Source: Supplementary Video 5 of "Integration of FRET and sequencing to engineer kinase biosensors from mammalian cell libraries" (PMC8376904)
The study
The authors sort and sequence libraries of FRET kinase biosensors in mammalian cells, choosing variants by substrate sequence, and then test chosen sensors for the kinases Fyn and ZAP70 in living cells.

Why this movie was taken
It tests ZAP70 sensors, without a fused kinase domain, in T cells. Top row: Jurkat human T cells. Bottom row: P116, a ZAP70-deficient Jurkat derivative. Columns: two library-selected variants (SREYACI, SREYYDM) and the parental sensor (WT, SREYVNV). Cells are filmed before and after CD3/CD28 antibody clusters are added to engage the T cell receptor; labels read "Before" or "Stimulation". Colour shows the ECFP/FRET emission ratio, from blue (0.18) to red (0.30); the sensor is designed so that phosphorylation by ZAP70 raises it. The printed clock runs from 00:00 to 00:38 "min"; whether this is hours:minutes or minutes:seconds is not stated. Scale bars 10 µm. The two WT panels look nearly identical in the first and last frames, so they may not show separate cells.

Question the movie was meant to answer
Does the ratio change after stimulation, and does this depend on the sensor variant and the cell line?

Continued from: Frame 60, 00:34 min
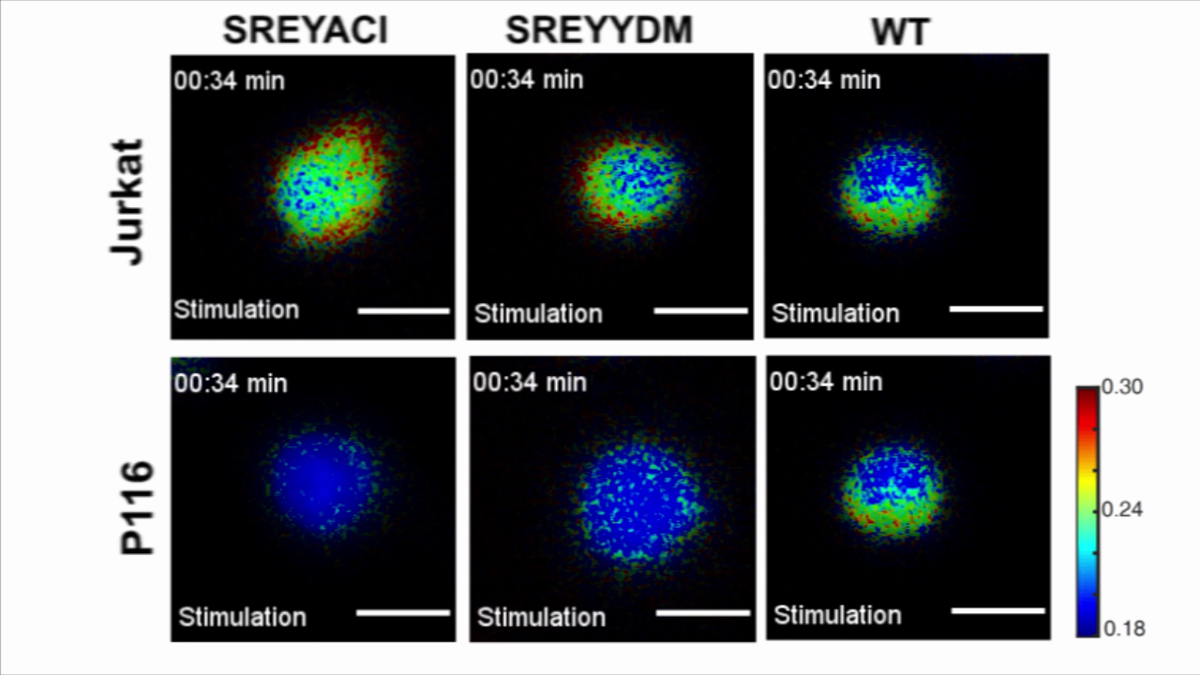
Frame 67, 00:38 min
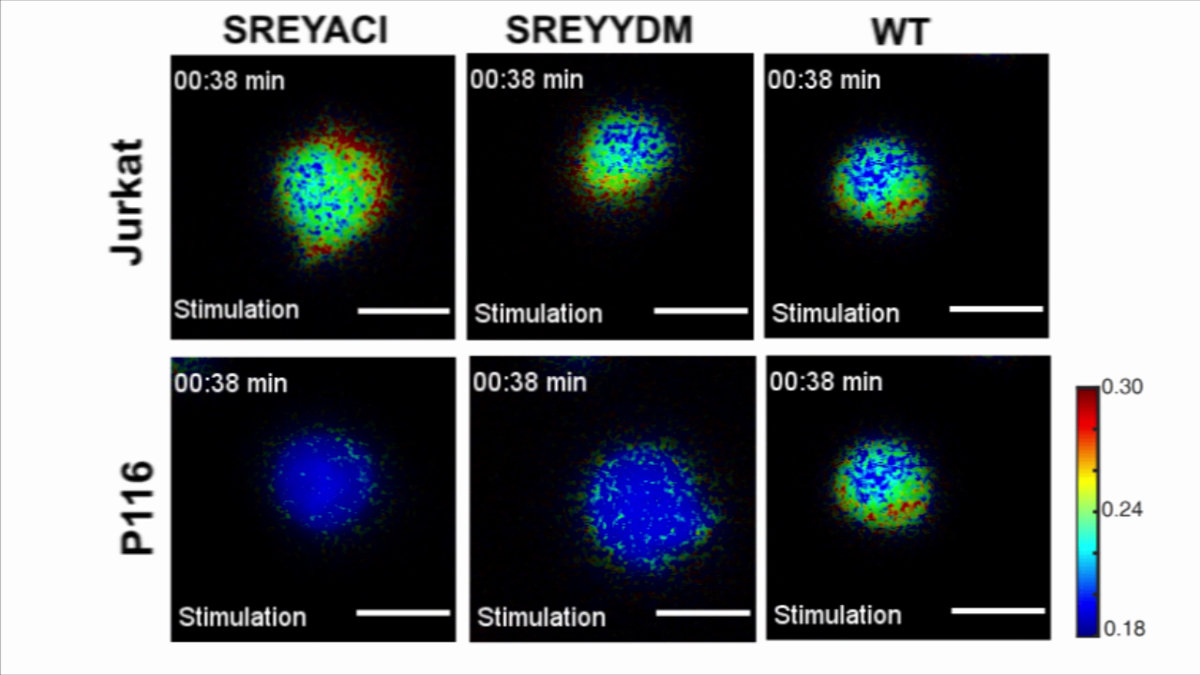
ZAP70 signalling is still on in both Jurkat cells with selected sensors as the movie ends. The SREYACI cell rounds up at 00:36, then pushes out a small point by 00:38, keeping a strong high-ratio crescent and an intermediate body; about two thirds of its peak rise remains. The SREYYDM cell drifts on with a weaker raised side, retaining about half of its rise.

The WT cell's crescent regains high values at 00:36 while the cell stays round, so its ratio does not depend on lobe extension alone. Its average returns to about 0.23, the level it had before stimulation. Rotation or modest phosphorylation could explain this, but it is no clear response.

Both P116 cells with selected variants remain low, even as the SREYYDM cell grows a corner; that cell's intermediate speckle is densest at 00:36 and then recedes. With another ZAP70 sensor, built on a LAT sequence, P116 cells also gave no response, and its authors concluded that Src-family kinases could not phosphorylate it without ZAP70 (PMC2211399). Lck alone therefore probably does not drive these sensors either. One cell per condition cannot exclude kinases downstream of ZAP70; restoring ZAP70 to P116 would test dependence on it.

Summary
T cell receptor clustering normally lets Lck phosphorylate receptor tails, where ZAP70 docks, becomes active and phosphorylates its substrates. Here the sensor acts as a substrate, its ECFP/FRET ratio reporting the balance between kinase and phosphatases.

At rest (clock 00:00), both selected variants were mostly low, averaging about 0.21 with intermediate speckle in Jurkat cells. The Jurkat SREYYDM cell showed a first, local rise at 00:08, already labelled stimulated, peaked near 0.25 at 00:12, then slowly lost about half of that rise by 00:38. The Jurkat SREYACI cell, still unstimulated at 00:08, rose from 00:10, peaked near 0.26 at 00:14 and settled to a plateau near 0.24, keeping a high-ratio crescent beside a lower, possibly nuclear region. Both cells peaked three time points after their last unstimulated frame. Phosphorylation therefore continued to offset dephosphorylation, less completely with SREYYDM.

The P116 cells with the same variants changed shape but remained low, consistent with absent ZAP70; the SREYYDM one slowly gained scattered speckle from about 00:24, without a coherent raised region. The WT sensor started highest, near 0.23, dipped to about 0.21 and returned to 0.23, with no sustained increase.

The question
The movie answers partly. With SREYACI, the Jurkat ratio rises strongly and lastingly after stimulation (00:08 against 00:14, 00:20 and 00:38). With SREYYDM the rise is nearly as fast and somewhat smaller, and it fades further (00:06 against 00:12 and 00:38). Neither variant rises coherently in P116, so the response depends on cell line, as expected if ZAP70 is needed. WT has no clear response: its cytoplasm-like high regions become more contrasted after stimulation (00:20, 00:30), but its average never exceeds rest.

Only one cell represents each condition, and WT's cell-line comparison is unusable because both panels show the same images of one cell throughout. P116 cells sit at the bottom of the display, so small changes there could be hidden. The clock is probably hours and minutes, since the paper's CAR-T movie is labelled in minutes with the same step of two, but one P116 label is ambiguous at 00:08 and sampling is coarse, so response speed is only approximate.

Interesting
First, responding Jurkat cells keep a low region opposite the high-ratio crescent (00:20 to 00:38). This may be the nucleus, with sensor phosphorylated mainly in cytoplasm. The paper's movie of kinase inhibition supports this: well-spread cells show a lower ratio in the nucleus, and TAK-659 narrows that gap without abolishing it in the regions compared. Some of the contrast may thus not need ZAP70 activity, as WT before stimulation also suggests. Confidence is moderate; a nuclear dye and sensors confined to nucleus or cytoplasm would test it.

Second, the two variants hold their signal differently: SREYACI keeps about two thirds of its peak rise, SREYYDM about half. The sensors' substrate sequences may differ in how well ZAP70 phosphorylates them or how tightly the SH2 domain shields the phosphotyrosine from phosphatases. Confidence is low, because cell-to-cell variation, focus or bleaching could do the same. Adding a ZAP70 inhibitor at the plateau and timing the decay in many cells, alongside phospho-ZAP70 and phospho-LAT measurements, would separate these.

Third, resting Jurkat cells show more intermediate values than resting P116 cells (00:00), especially with SREYYDM. Tonic ZAP70 activity could explain this, but confidence is low because expression and noise may differ. Inhibiting ZAP70 in resting Jurkat cells, restoring it to P116 and using a tyrosine-to-phenylalanine sensor across many expression-matched cells would test it.

